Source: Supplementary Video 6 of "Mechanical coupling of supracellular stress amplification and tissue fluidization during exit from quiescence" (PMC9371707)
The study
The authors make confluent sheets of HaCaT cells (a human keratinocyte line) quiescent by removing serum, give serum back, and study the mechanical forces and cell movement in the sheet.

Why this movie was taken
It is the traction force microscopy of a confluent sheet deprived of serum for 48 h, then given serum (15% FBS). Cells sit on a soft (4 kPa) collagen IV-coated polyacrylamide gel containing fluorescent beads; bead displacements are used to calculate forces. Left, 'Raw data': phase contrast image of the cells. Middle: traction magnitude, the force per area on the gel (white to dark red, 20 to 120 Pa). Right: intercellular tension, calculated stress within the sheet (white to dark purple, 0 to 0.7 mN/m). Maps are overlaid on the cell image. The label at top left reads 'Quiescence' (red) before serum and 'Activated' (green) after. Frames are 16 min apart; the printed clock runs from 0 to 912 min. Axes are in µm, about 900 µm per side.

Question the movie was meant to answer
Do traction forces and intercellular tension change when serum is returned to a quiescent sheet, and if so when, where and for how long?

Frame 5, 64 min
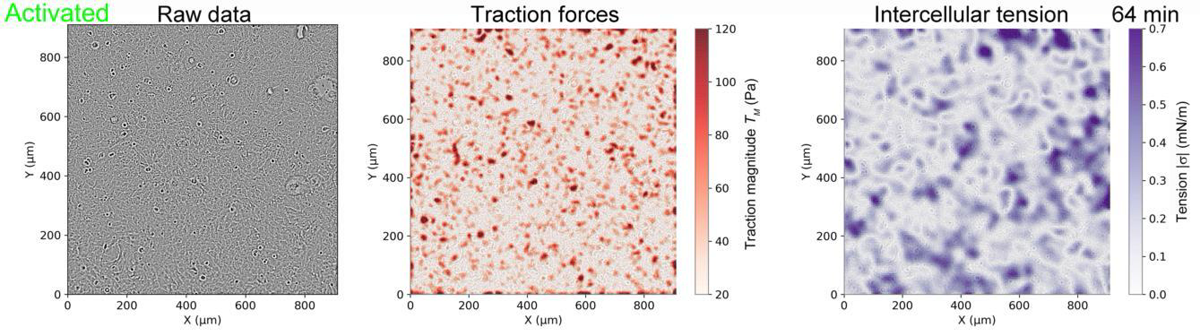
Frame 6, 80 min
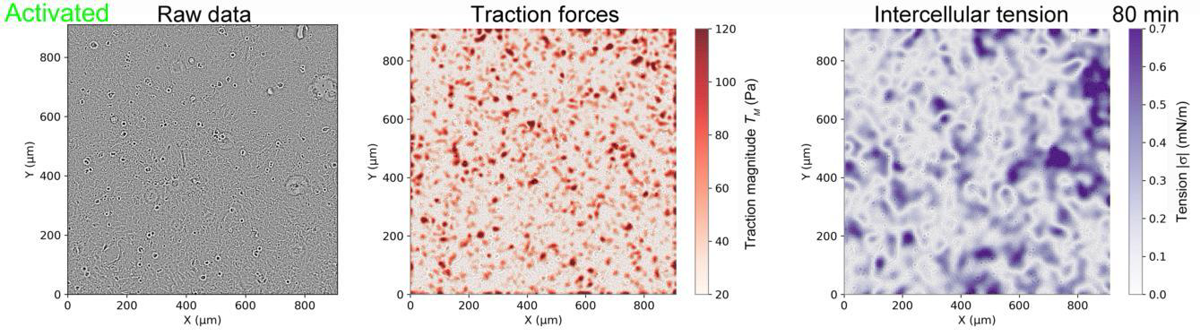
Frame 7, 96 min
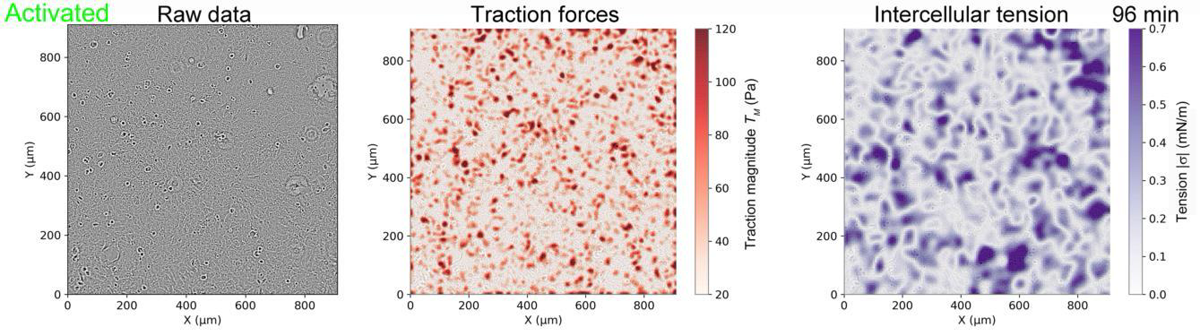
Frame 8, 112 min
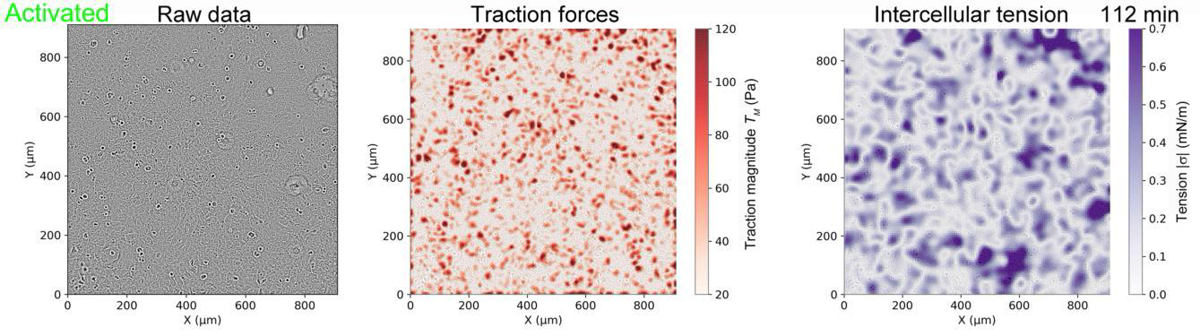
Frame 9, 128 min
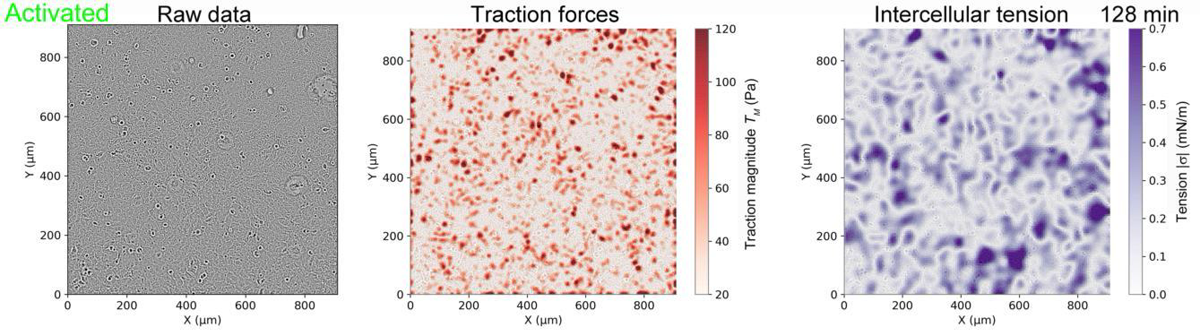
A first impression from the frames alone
Force and migration are separated in time: fast collective motion develops as traction fades. Seen (notes): cells move at no more than about 3 µm/h while strong traction covers about 30% of the field, yet at about 35 µm/h at 848 min when traction is as low as before serum. The same low traction therefore goes with two opposite states, still and migrating. Inference: an early contractile programme may hold cells in place through opposed pulls, and a later programme may align them so that little net pull is needed. Established: earlier HaCaT work found that serum-triggered migration needs EGFR (PMC6131553). One field cannot show that the decay of force permits motion.

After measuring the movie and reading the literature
Skin-cell sheet pulls first, then migrates
In one filmed sheet of resting human skin cells given serum, the cells pulled hard on their substrate for a few hours while barely moving and flowed together at about 30 µm/h only once most of that pulling had faded; the source paper plots this same result for six fields, and why the two follow each other is not settled by the movie.

Resting keratinocyte sheets that get serum back first pull and then move. What cannot be decided comes first: no inhibitor was washed out, so whether the early contraction holds the cells, prepares them or merely precedes their migration is untested.

In this one field, pulling is strong by the first frame after serum: the area with traction above 40 Pa goes from at most 1% to 22% at 64 min and 28% at 96 min. For two to three hours the cells hardly move, at 1.3-1.7 µm/h. Traction then fades, to 4% of the area at 368 min, when speed is 2.7 µm/h, and to 1% at 512 min, when speed is 12 µm/h. At 848 min cells move at 32 µm/h, nearly in parallel, with almost no traction above 40 Pa. Fading and speeding up overlap, but traction falls to a quarter of its peak before speed passes 6 µm/h in 16 of 16 parts of the field. Tracking recovered imposed shifts and fixed debris excludes drift. The observation is confirmed.

Late onset of motion repeats in two of two other measured movies and is absent from both control wells. None of the five maps force, so the relation itself repeats only in the paper's figures.

The paper reports it. Fig 2F,G plot falling traction and tension against rising speed in six fields, and the text calls the inverse correlation unexpected and describes pulls that cancel over more than 100 µm.

The idea of a brake gets mixed evidence. Against it, none of four actomyosin inhibitor arms reaches the control's speed or clearly starts sooner, and longer starvation goes with more tension and faster migration. For it, Rac1 and FAK inhibition leave traction high and cells still, and parts of this field that lose traction earlier tend weakly to start earlier (Spearman 0.27 to 0.49, none significant). Continuous drug may also stop the motor that cells migrate with.

The authors say displacement is driven by tension decay. One arm limits this: with the ERK inhibitor, traction falls, more slowly than in controls, to about 10 Pa while speed stays at or below 3 µm/h (by eye). Decay is then not sufficient, though it may still be necessary.

My best account, at about 60%, is two linked responses in sequence, with actomyosin needed for migration. That cells in aligned flow need little net pull remains an inference. Fast migration with low traction is also known on aligned collagen. The finding is real and already published with this very movie, so the interest is low.

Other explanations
(1) Early contraction is a brake whose loss releases motion (first reader): for, force falls first in 16 of 16 sub-regions, correlations positive, Rac1/FAK arms keep high traction and stay still; against, in 0 of 4 actomyosin inhibitor arms (Y-27632, blebbistatin, latrunculin A, SMIFH2) does the sheet reach the control's speed or clearly start sooner, and deeper quiescence gives more tension and more migration. Not excluded, because continuous drug may also block the motor of migration. About 15%. (2) Displacement is driven by tension decay (authors' wording): for, same timing and slower decay when migration is blocked; against, with the ERK inhibitor traction falls to about 10 Pa by 24 h while speed stays at or below 3 µm/h (1 of 5 migration-inhibitor arms). That decay is slower than control and ERK may be needed separately, so it shows only that decay is not sufficient. About 15%. (3) Low traction because cells are carried by neighbours outside the field: for, flow enters from the field's edges and from the rim in S2; no force map covers a whole well, so untested. About 8%. (4) Artefact of drift, clipping or tracking: against, fixed debris, validated tracking, trypsin reference. About 2%.

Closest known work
Nearest: PMC9371707 (source, opened): same result and movie, averaged over six fields. Left as new by this check: only the per-sub-region ordering (16 of 16, one field) and the by-eye remark on the ERK arm. PMC6131553 (opened, passages): HaCaT serum-triggered, EGFR-dependent collective migration; the passages opened show no traction measurement. PMC11023523 (opened, passages): ordering of motion in serum-activated quiescent keratinocytes by vortex-antivortex annihilation; cites the source for early stress amplification on soft gel and says the role of forces is under study. PMC11717197 (opened, passages): MCF10A sheets move faster with less traction on aligned collagen; same low-force fast motion, but set by substrate and not by time after serum. PMC13290391, PMC5379206, PMC7314837 (openings only, not opened): force and growth-factor-driven or collective migration; in HB-EGF both force and speed rise.

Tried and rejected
Stage drift (fixed debris). Tracking failure at low speed (imposed shifts recovered) and high speed (79-95% of windows usable). The step across the serum pause, discarded as a contrast change. Local coupling as evidence either way: four positive but non-significant correlations, n=16 non-independent sub-regions, so neither coupling nor its absence is shown. First force-map run returned nothing and was redone in a check. S3 and S4 were viewed as stills only: basal actin dots in the first S3 frame are mostly gone in the last, as the paper says; no force can be read from them.

